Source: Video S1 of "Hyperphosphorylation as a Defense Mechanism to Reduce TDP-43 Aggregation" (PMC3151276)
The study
TDP-43 is found in inclusion bodies in ALS and a form of frontotemporal lobar degeneration. The authors express full-length or truncated TDP-43 in cultured cells and Drosophila, and ask how phosphorylation of certain serines relates to its aggregation.

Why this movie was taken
To follow one truncated form over time in living cells. Neuro2a cells (mouse neuroblastoma line) were transfected with ND251, TDP-43 lacking its N-terminal 251 amino acids, without the serine mutations, tagged with eGFP. Green is eGFP-ND251; grey is phase contrast, showing the cells. There is no marker for nuclei, phosphorylation or ubiquitin. Single panel, overlay of the two channels, widefield inverted microscope, 40x oil objective. Imaging began 4 h after transfection, one image every 30 min for 24 h (49 frames). The printed clock starts at 00:00 and ends at 001:00:00, which appears to be days:hours:minutes. Scale bar 10 µm.

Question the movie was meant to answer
When and where does the green signal appear in the cells, and how do its form, size, number and position change, if at all, over 24 h?

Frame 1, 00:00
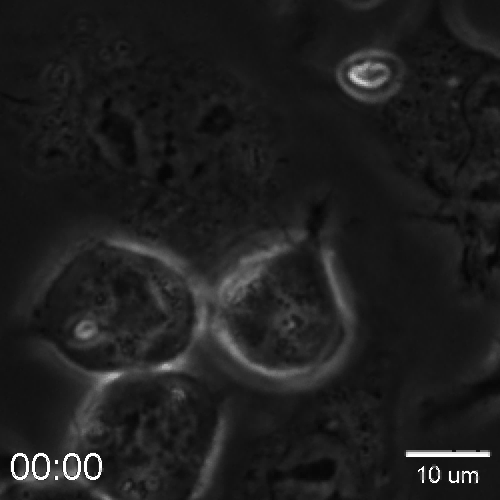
These Neuro2a cells have been given a plasmid for eGFP-ND251 but show no detectable reporter signal yet, 4 h after transfection. Full-length TDP-43 is a mainly nuclear RNA-binding protein that regulates splicing and RNA stability and shuttles to the cytoplasm. Removing the first 251 residues takes away the N-terminal domain, the nuclear localization signal, RRM1 and most of RRM2. What remains is mainly the glycine-rich, prion-like C-terminal region, which carries the serines phosphorylated in disease inclusions. From other work, such fragments tend to stay in the cytoplasm and aggregate; the movie tests whether, where and how that happens in living cells.

Three compact, rounded cells touch one another, their phase halos marking thick cell bodies, and one extends a short, tapered process from its upper edge. Flatter, well-spread cells lie around them. The granular interiors probably reflect organelles and vesicles. The refractile body in one rounded cell could be a vacuole or adhering debris, and without eGFP signal it cannot be called an inclusion.

The dark state fits the time needed for plasmid to reach the nucleus, be transcribed and translated, and for the eGFP chromophore to mature. Some cells may also be untransfected, and low, diffuse protein could lie below detection.

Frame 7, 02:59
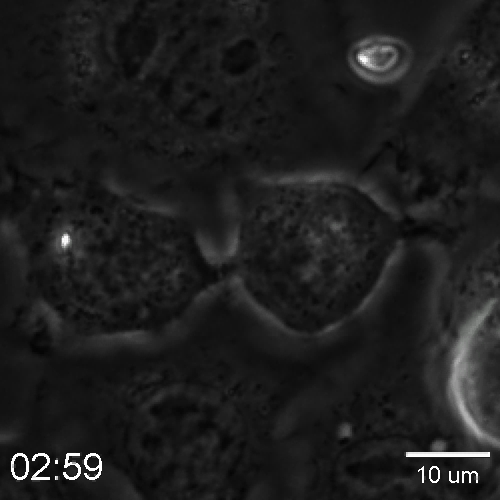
The eGFP-ND251 reporter is still undetectable in these cells 7 h after transfection, so any fragment made so far is too scarce, too dilute or too immature to show. Meanwhile the cells keep remodelling their shape and adhesion. The lower member of the trio loses its rounded, haloed outline within the first half hour, probably by flattening or moving away. The other two stay joined, but their broad contact narrows to a thin bridge as their bodies become angular and form tapered corners. Actin-driven protrusion and new substrate adhesions probably pull them into these shapes, with tension concentrated at the remaining contact. They could be sister cells still joined after division, but no division was seen and ordinary adhesion would look similar.

The refractile body in the left cell brightens, fades and reappears without any eGFP signal. That suggests a vesicle or debris changing orientation or focus, and gives no evidence of TDP-43 aggregation.

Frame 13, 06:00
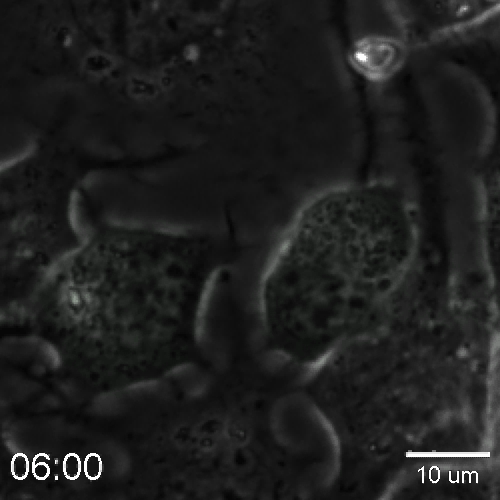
The two central cells have now made enough eGFP-ND251 to detect. A sparse trace at 05:00 becomes a faint signal through both cell bodies at 05:29 and strengthens slightly by 06:00, about 9.5-10 h after transfection. It is diffuse, with no bright focus, so visible fragment accumulates here before any visible inclusion; small oligomers would not be resolved. Without a nuclear marker, and with out-of-focus light from thick cells, nuclear exclusion cannot be judged. Surrounding cells stay dark, probably because they are untransfected or express too little. The matching onset in both cells would fit sisters that shared plasmid: in HeLa and U2OS cells, transfected plasmid is expressed only after mitosis, usually 2-5 h later (PMC8776997). The division itself was not filmed, so this is not proved.

Their thin contact persists through 05:29 and is gone by 06:00, leaving a gap as both cells broaden. Spreading and contractile tension probably pulled it apart; if they are sisters, it could have been the last intercellular bridge. Meanwhile a neighbour presses against the right cell, so this remodelling need not be a response to TDP-43. The left cell's refractile body dims without becoming an eGFP focus.

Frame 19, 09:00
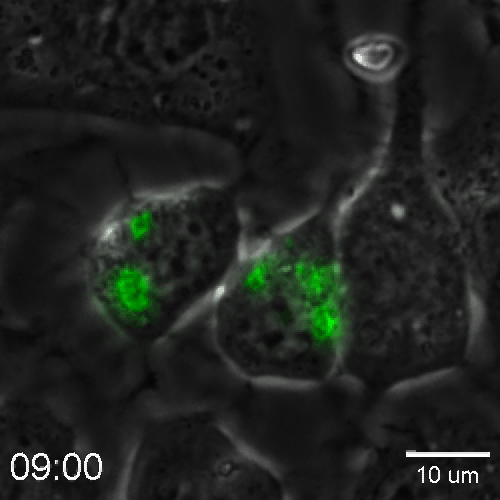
EGFP-ND251 has moved from a diffuse pool into visible inclusions, in both expressing cells. By 06:30, only an hour after diffuse signal became clear, the left cell has several small, faint foci and the right cell has a first one at its lower edge; the right cell has several by 07:00. This near-synchrony suggests that aggregation starts once the fragment passes a threshold concentration. In the left cell, two neighbouring foci at 06:30 are replaced by one larger focus at 07:00, probably by merging. The foci then brighten and enlarge while the surrounding haze fades, suggesting that they recruit soluble fragment as well as newly made protein.

The left cell's middle focus fades after 07:30 and two remain. It may have dissolved, merged or left the focal plane. The larger survivor looks ring-like at 08:00-08:30, perhaps a shell around a core or organelle. The right cell's foci gather into irregular clusters, mostly beside its unlabelled neighbour, possibly through transport or collision. These eccentric positions fit cytoplasm, but there is no nuclear marker.

The refractile body stays separate from the foci. The two cells regain contact by 07:30, so their separation was temporary.

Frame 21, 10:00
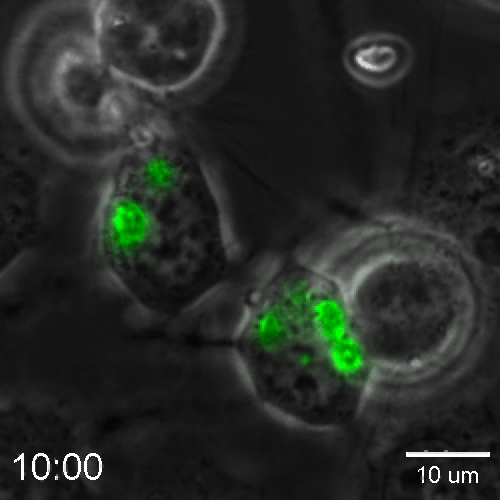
The right cell consolidates its eGFP-ND251 inclusions. By 09:30 its irregular clusters beside the unlabelled neighbour have become two sharply bounded, touching bodies with dimmer centres, each about 4 µm across, and they brighten by 10:00 without fully merging. Fragment probably keeps joining them while small aggregates coalesce and pack together. Fine puncta and a small separate focus remain, so assembly is still going on at several sites. Ring-like inclusions in both cells make a shell around a core or trapped organelle more plausible, although widefield optics cannot settle this. The left cell's larger inclusion also brightens, while its smaller one turns fuzzy, perhaps by leaving focus.

Both inclusion-bearing cells stay attached as they change shape and separate again, carrying their inclusions with them. The unlabelled neighbour withdraws its process and rounds up by 10:00, and another unlabelled cell is already round at 09:30. Mitotic rounding or loss of adhesion could explain this; visible aggregation cannot, since neither has detectable reporter.

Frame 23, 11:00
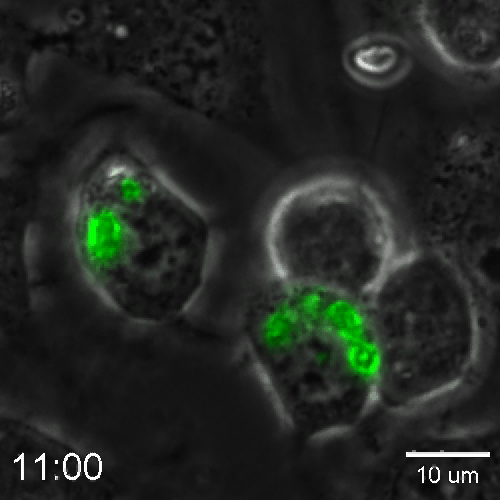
EGFP-ND251 inclusions are now maturing more than multiplying. In the left cell, the smaller inclusion returns at 10:30 as a compact ring, so its earlier fuzziness was probably defocus rather than dissolution. It stays separate from the larger inclusion, which still has a dimmer interior. In the right cell, the two touching bodies persist without fusing. Nearby puncta condense into another body by 11:00, and the focus on the opposite side enlarges, while a tiny isolated focus dims. Recruitment of fragment and local clustering would explain this. The inclusions now form an arc around a largely unlabelled region with dark, nucleolus-like bodies that is probably the nucleus, favouring a cytoplasmic location.

The left cell crawls away, carrying its inclusions in the same arrangement, so visible aggregation has not stopped motility. Beside the right cell, the neighbour that stayed rounded from 10:00 to 10:30 is replaced at 11:00 by two smaller, touching, unlabelled cells, one on each side of its former place. Mitotic rounding followed by division is the best explanation, although the furrow fell between frames. Any fragment made by the mother must have been below detection.

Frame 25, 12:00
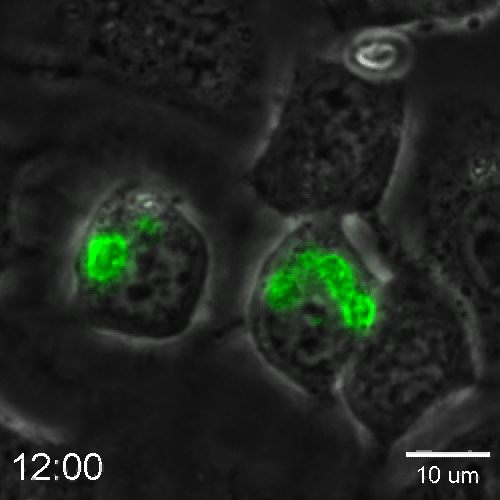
The right cell is packing its eGFP-ND251 inclusions together more than starting new ones. The gaps between bodies in its arc fill in, so that by 12:00 they form an almost continuous curved band. Rims and dim centres still show within it, so the bodies have clustered without rounding into one drop. That suggests solid-like or slowly relaxing material, although membranes or cytoskeleton could also hold them apart. Crowding beside the probable nucleus could come from transport along microtubules, as in aggresome formation, but neither is marked here.

The tiny isolated focus persists beside a phase-dark body that is probably a nucleolus, inside the region framed by the arc. It could lie in the nucleus, or in cytoplasm above or below it. The left cell keeps two separate inclusions, the larger with a bright rim and the smaller again blurred.

The two new neighbours flatten and spread, the round one quickly by 11:30, as daughter cells do when they re-adhere after mitosis. Neither yet shows reporter.

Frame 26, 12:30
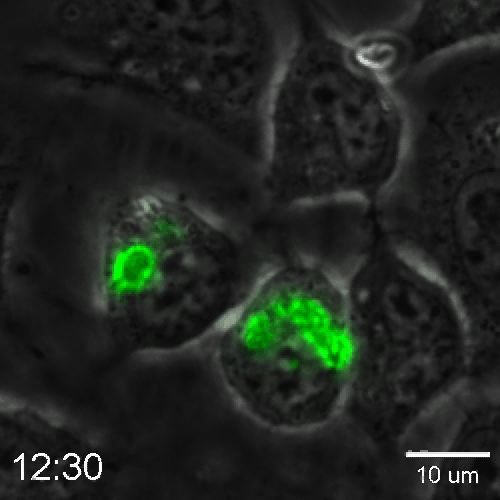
The right cell moves its eGFP-ND251 inclusions as one assembly. Its body rounds up and shifts about 5 µm away from the unlabelled cell above, opening a gap, yet the arc keeps its shape and its place around the probable nucleus. The inclusions must therefore be held by the nucleus, cytoskeleton or crowded cytoplasm, rather than drifting freely. The tiny focus also travels with the phase-dark body beside it, so the two are probably physically linked or confined together, though its depth remains unknown. Within the arc, the bodies stay mottled and the ring-like end looks more filled, through tighter packing or a change of focus.

The left cell becomes wedge-shaped and stretches toward the right cell, nearly closing the gap between them. Its larger inclusion again shows a clear rim and dim centre, so this architecture persists. Its smaller one stays dim and blurred, without fusing. Loss of adhesion above and contractile pull probably reposition the right cell; inclusion-bearing cells still remodel actively.

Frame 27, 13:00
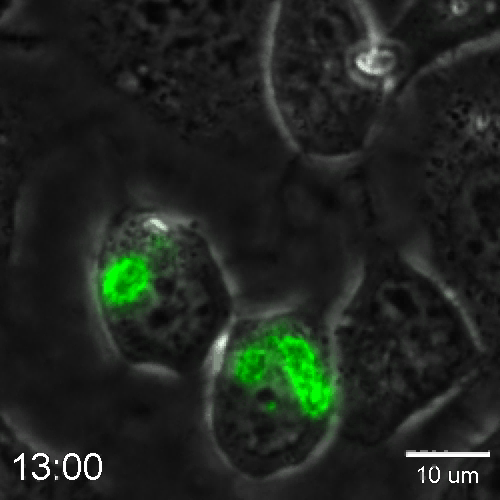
The right cell's eGFP-ND251 inclusions stay distinct even though they are packed together. The arc now reads as a round body about 4 µm across and a compact band roughly 10 µm long, joined by dimmer material. The fragment probably forms cohesive clusters that can shift against each other but do not flow into one drop; a tilt of the arc out of focus could also dim the bridge, so true separation is unproven.

The cell moves about another 5 µm, and the arc again travels with it. The tiny focus keeps the same offset from the phase-dark body, strengthening the case that they are linked or confined together.

The left cell rounds from a wedge into an oval and now meets the right cell at a narrow corner. Its larger inclusion keeps a bright rim but its dim centre looks smaller, through filling or defocus; the smaller stays faint. The unlabelled cell above also retracts, widening the gap, so such remodelling does not require visible inclusions.

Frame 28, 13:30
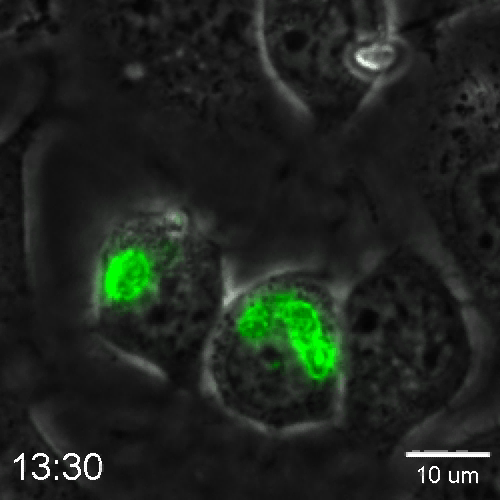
The right cell reverses direction, moving back about 5 µm toward the upper unlabelled cell and rounding up, and its eGFP-ND251 arc again travels as one unit. Brighter material once more joins the round body to the band, so the separation seen at 13:00 was probably tilt or defocus, although loose clusters may also have repacked. Mottling and a ring-like end persist, so the bodies still have not relaxed into one drop.

The arc now hugs a smoother, rounded region, probably the nucleus, with granular cytoplasm outside it, which favours a perinuclear cytoplasmic site. The dimmer tiny focus keeps its place beside the phase-dark body. Similar dark bodies in unlabelled neighbours support a normal structure, probably a nucleolus, rather than a product of aggregation.

The left cell meets the right along a broader contact. Its larger inclusion looks more filled, through packing or focus, while its smaller one is barely detectable. The upper unlabelled cell tapers and retracts further.

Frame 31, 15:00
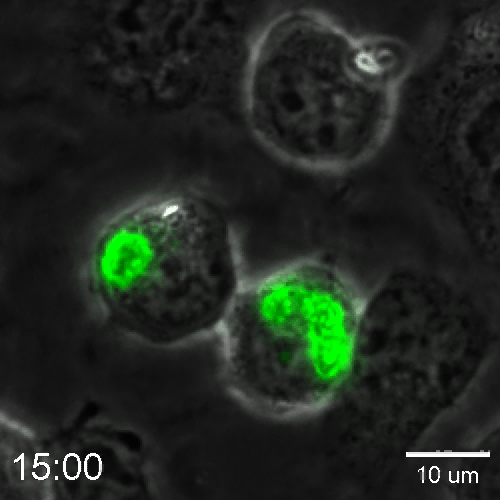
The two expressing cells keep enlarging and packing their eGFP-ND251 inclusions, with no sign that these dissolve or relax into smooth drops. In the right cell, the band thickens from about 4 to 5 µm and brightens, while the joined round body stays mottled. Newly made fragment is probably still being added, although rotation of the arc or focus could add to its apparent width.

The left cell's larger inclusion regains its bright rim and dim centre by 14:30, so its filled look at 13:30 was probably defocus. Its smaller one fades to a trace, through defocus, dissolution or absorption into its neighbour.

The tiny focus stays beside the phase-dark body until 14:30, then overlaps it as a blur, as if the pair turned together.

The right cell is angular at 14:00 and both cells are rounder by 15:00, still touching, without sustained blebbing or fragmentation. The upper unlabelled cell also rounds, so rounding need not reflect toxicity.

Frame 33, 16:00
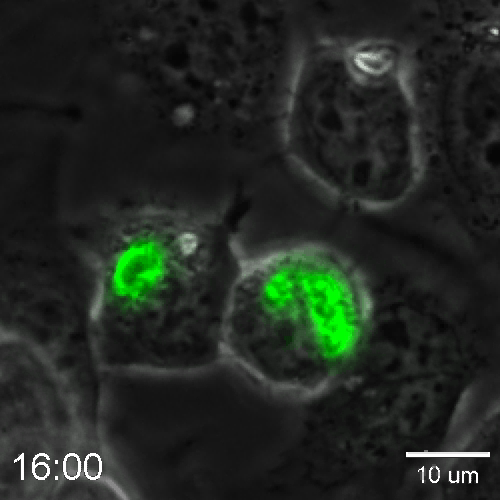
The expressing cells now reshape around eGFP-ND251 inclusions that hold roughly constant size, so growth has slowed or is hidden by bright, possibly saturated signal. The left cell flattens from a rounded body into a broad polygon with a straight lower edge and lengthens its contact with the right cell from about 5 to 9 µm. Renewed adhesion and cortical tension probably drive this, so a large inclusion does not prevent spreading.

Its inclusion stays about 6-7 µm across, with a rim and dim centre clearest at 15:30. By 16:00 its lower edge looks frayed into fine streaks. These could be fibrillar material or small aggregates joining it, but out-of-focus haze over granular cytoplasm would look similar. No separate smaller inclusion is evident.

In the right cell, the bridge between round body and band dims again by 16:00, repeating the 13:00 appearance, which favours a tilting or loosely linked assembly. The tiny focus fades to a trace over the phase-dark body, through defocus or loss.

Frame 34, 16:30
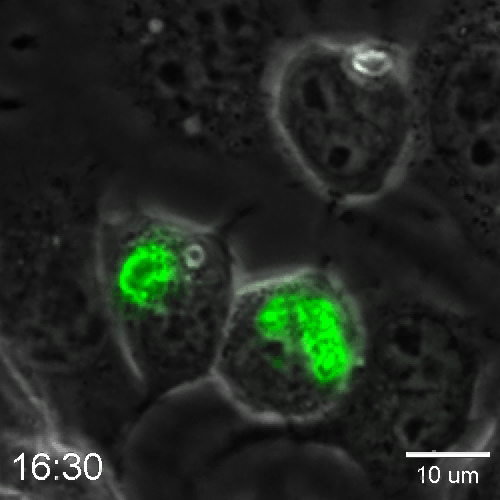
The right cell keeps its eGFP-ND251 assembly intact while its body shifts about 3 µm away from the upper unlabelled cell. The arc travels with it at nearly constant size, and brighter material again joins the round body to the band. This dimming and return of the bridge favours tilt or focus over repeated breakage. A ring-like outline is visible again at the band's lower end, so packed units still have not relaxed into one drop.

The tiny focus returns beside the now sharper phase-dark body, so its fading at 16:00 was probably defocus rather than loss. The pair's lasting association still suggests they are linked or confined together.

The left cell loses its straight lower edge and tapers downward, yet keeps its long contact with the right cell. Its inclusion keeps a rim, dim centre and ragged edge, so the fraying may be real, though haze remains possible. The refractile body now looks like an unlabelled ring, favouring a vacuole. Smooth domed margins appear below both cells, probably from neighbours spreading or moving in.

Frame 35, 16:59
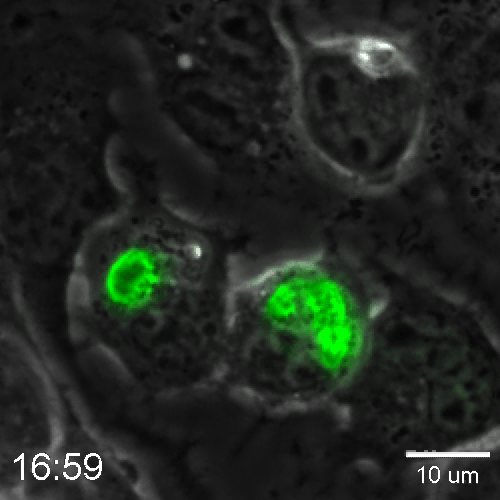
The left cell spreads outward while keeping its single large eGFP-ND251 inclusion. Its outer margin advances about 4 µm and gains smooth, lobed edges, which could be lamellar protrusions or brief blebs; one frame cannot separate them, and the lobes above may belong to a neighbour. The inclusion shifts about 2 µm the same way, so it probably remains held in the cytoplasm. Its rim is smoother and the streaks along its lower edge are gone, so the fraying at 16:00-16:30 was probably defocus or loose material that has since packed in.

The right cell's arc stays joined, with its lower end more filled and a ring-like outline in the round body. The tiny focus is no longer distinct, but focus has changed too often to call this loss.

A third cell starts to show the reporter. The cell to the lower right, one of the two daughters first seen at 11:00, now has faint, mesh-like signal around its dark, nucleolus-like bodies, about twice its level at 16:00-16:30 and well above an unlabelled neighbour. That is about 6 h after its probable division, fitting plasmid reaching the nucleus at mitosis. The signal lies where the nucleus should be, which would set this cell apart from the first pair.

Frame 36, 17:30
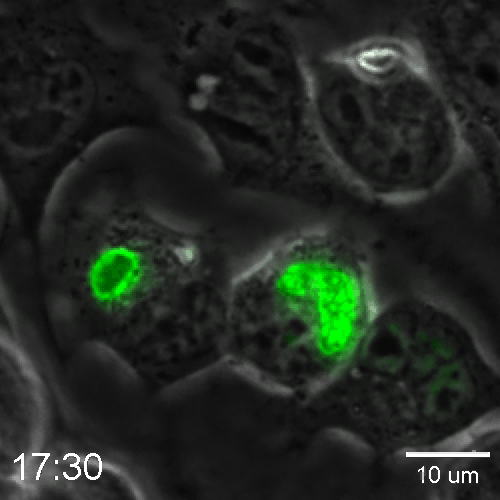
The left cell's large eGFP-ND251 inclusion holds together while the cell's surroundings change. A broad, smooth, organelle-poor margin replaces the lobes of 16:59 and extends about 4 µm farther on the outer side; it could be a spreading lamella, a large bleb or a neighbour's edge. The inclusion shifts about 2 µm the same way, probably carried with the cytoplasm. It is now a sharply rimmed oval with an evenly dim, but not empty, interior. Better focus may explain the sharpness, but the outline supports a shell with less fragment, or less accessible fluorescence, inside.

In the right cell, the round body and band form one thick, mottled hook, again packed without rounding into a drop. A faint trace reappears beside the phase-dark body, so the tiny focus was probably not lost.

The lower-right cell accumulates fragment quickly, and mainly in its nucleus. Patchy signal fills the spaces between dark nucleoli inside a region with a sharp, curved border, and is about six times stronger there than in the vesicle-filled cytoplasm that the region curves around. In other work C-terminal fragments are found in both compartments and most aggregates are cytoplasmic, but a minority are nuclear (PMC3013128). No compact inclusion is visible here yet.

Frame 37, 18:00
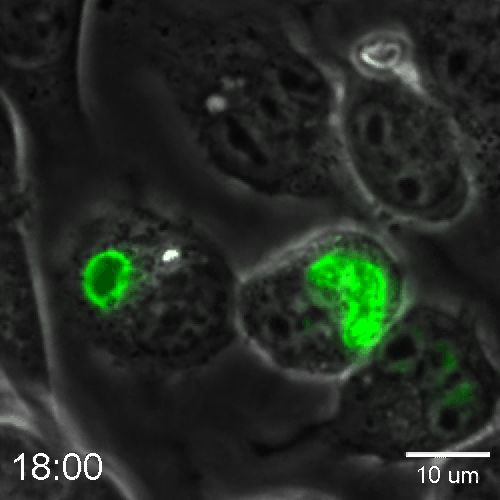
The right cell carries its eGFP-ND251 assembly along as its body shifts about 3 µm away from the left cell, and the mottled hook keeps its shape throughout. The packed inclusions still behave as a cohesive, anchored mass rather than a fluid drop. A faint trace of the tiny focus remains, but several dark bodies now lie nearby, so its pairing with one of them is less certain.

The left cell's inclusion keeps its bright rim and evenly dim interior at about 6-7 µm, shifting only about 1 µm, which supports a stable shell-like architecture. The smooth outer margin of 17:30 has gone, leaving a compact granular body, and the domes below have vanished as well. Rapid retraction, transient blebs or a passing neighbour would all fit.

The lower-right cell begins to aggregate its fragment. The peak signal nearly doubles in half an hour and the mesh breaks into separate bright patches wedged between the nucleoli, about an hour after its reporter became visible. This is close to the delay in the first pair, but the patches probably form inside the nucleus, where dense nucleoli exclude them.

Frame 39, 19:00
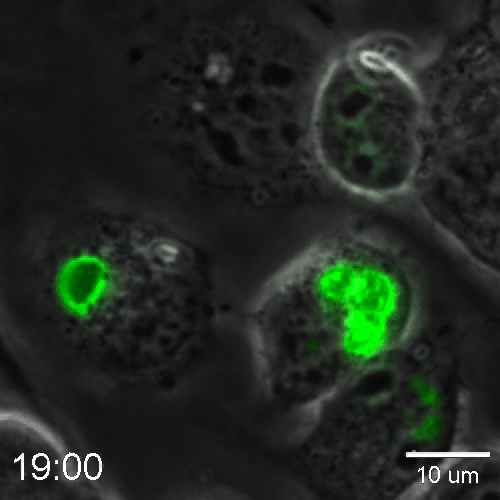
The upper neighbour, dark until now, begins to accumulate visible eGFP-ND251. A trace beside one phase-dark body at 18:30 becomes a faint network around both by 19:00. The bodies look like nucleoli and a granular cytoplasm beside them stays unlabelled, so the network is probably nuclear, though cytoplasm above or below cannot be excluded. At about 44 kDa, the fusion is small enough to enter slowly by diffusion, or it could be held in when the nuclear envelope reforms. This cell and the lower-right cell are the two daughters seen at 11:00, so one late division probably gave rise to both late expressers.

In the lower-right cell, integrated patch signal roughly triples from 18:00 to 19:00 as the patches gather into two bodies on one side of the nucleus. Visible signal therefore leads to condensation within about 2 h here.

The original pair pulls apart, its corner contact thinning by 18:30 and opening into a gap by 19:00. The left cell's rimmed inclusion shifts about 3 µm away with its cell, and its rim and dim centre persist.

In the right cell, a constriction now divides the assembly into lobes, favouring packed units over a fluid drop, though tilt could contribute. The tiny focus looks broader and lies farther from the assembly's upper arm, so the two may not be rigidly linked.

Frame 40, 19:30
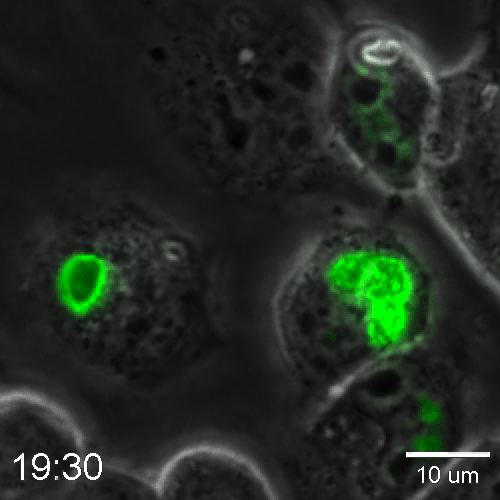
The two late-expressing sisters keep accumulating eGFP-ND251. In the upper neighbour, the network strengthens by about a third and moves with the dark nucleoli as the cell tapers, so this is expression rather than background. It fills the spaces between the nucleoli and stays out of them and of the granular cytoplasm beside them, which favours a nuclear site. In the lower-right cell, the two patches are now compact bodies, about 2-2.5 µm across, lying between the nucleoli just inside a curved border that is probably the nuclear envelope. Their total signal has changed little since 19:00, so they are packing more than growing, as the first pair's foci did after their diffuse phase.

The right cell rounds up and its outer edge retracts about 3 µm farther from the left cell. Its inclusion assembly follows by about 2 µm, keeping its hook and internal rims and gaps, so clustered units still do not relax into one drop. The constriction softens, so tilt probably contributed to it at 19:00. The tiny focus dims to a trace, through defocus or loss.

The left cell's rimmed inclusion is unchanged, supporting a stable structure.

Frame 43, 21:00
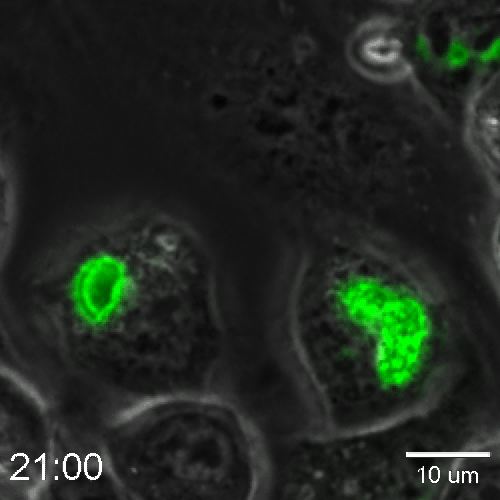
The upper neighbour now concentrates eGFP-ND251 into bright patches. Its faint network gives way by 20:00 to irregular foci that stay bright at 21:00, as the cell moves partly out of view. Fragment has probably crossed the threshold for local condensation, as in the first pair, though focus may contribute. The patches are moulded between unlabelled bodies that are dark in phase contrast, as dense nucleoli are and watery vacuoles usually are not, so a nuclear site is likely. In the lower-right sister, one of the two patches is ring-like at 20:00, with a dim centre like the first pair's inclusions. By 21:00 its inclusion-bearing nucleus has slid out of the field, leaving only vesicle-rich cytoplasm in view.

The right cell spreads into an angular shape and carries its hooked assembly about 4 µm. The hook keeps its size but looks finely mottled, consistent with packed small aggregates rather than a fluid drop. The tiny focus persists as a trace, so its dimming was not loss.

The left cell's inclusion enlarges again, its area up by about a fifth since 19:30, so fragment is probably still being added. It shows a second, inner rim at 21:00. Layering, folding or a tilted shell could produce this; one frame cannot decide.

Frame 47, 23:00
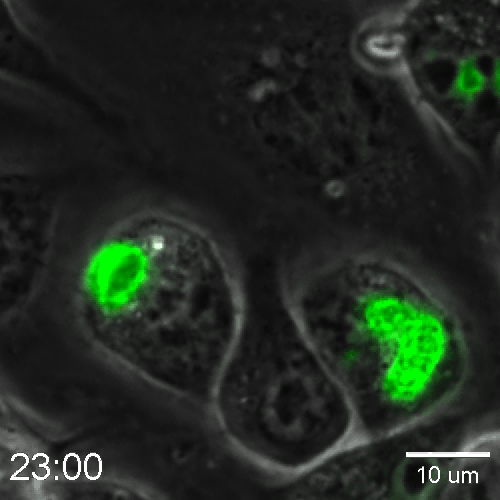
The left cell's eGFP-ND251 inclusion keeps growing, while the right cell's hook has reached a plateau. From 21:00 to 23:00 the left body's integrated signal rises by about 30% and its area by about 15%; the right hook's area is almost unchanged, although saturation could hide some gain in both. Continued supply and recruitment probably differ between the two cells.

An unlabelled neighbour slides under the gap between them by 21:30, domes into it by 22:00 and then narrows upward between the two cells, probably by protruding and forming new contacts along their flanks. The left cell tapers beside it and the right cell rounds, yet the hook keeps its shape, with fine ring-like units still visible inside. The tiny focus also persists.

The left cell's second inner rim is gone at 21:30 and 22:00, so tilt or focus explains it better than stable layering. By 23:00 the rim looks thicker and the interior narrower, through rotation or inward addition of fragment.

In the upper neighbour, irregular patches sharpen into ring-like bodies by 22:00-22:30, wedged among dark nucleoli inside an oval outline with granular cytoplasm outside it. That favours nuclear inclusions. In the lower-right cell, a thin ring of signal surrounds a nucleolus at the edge of the field by 23:00; its patches lie out of view.

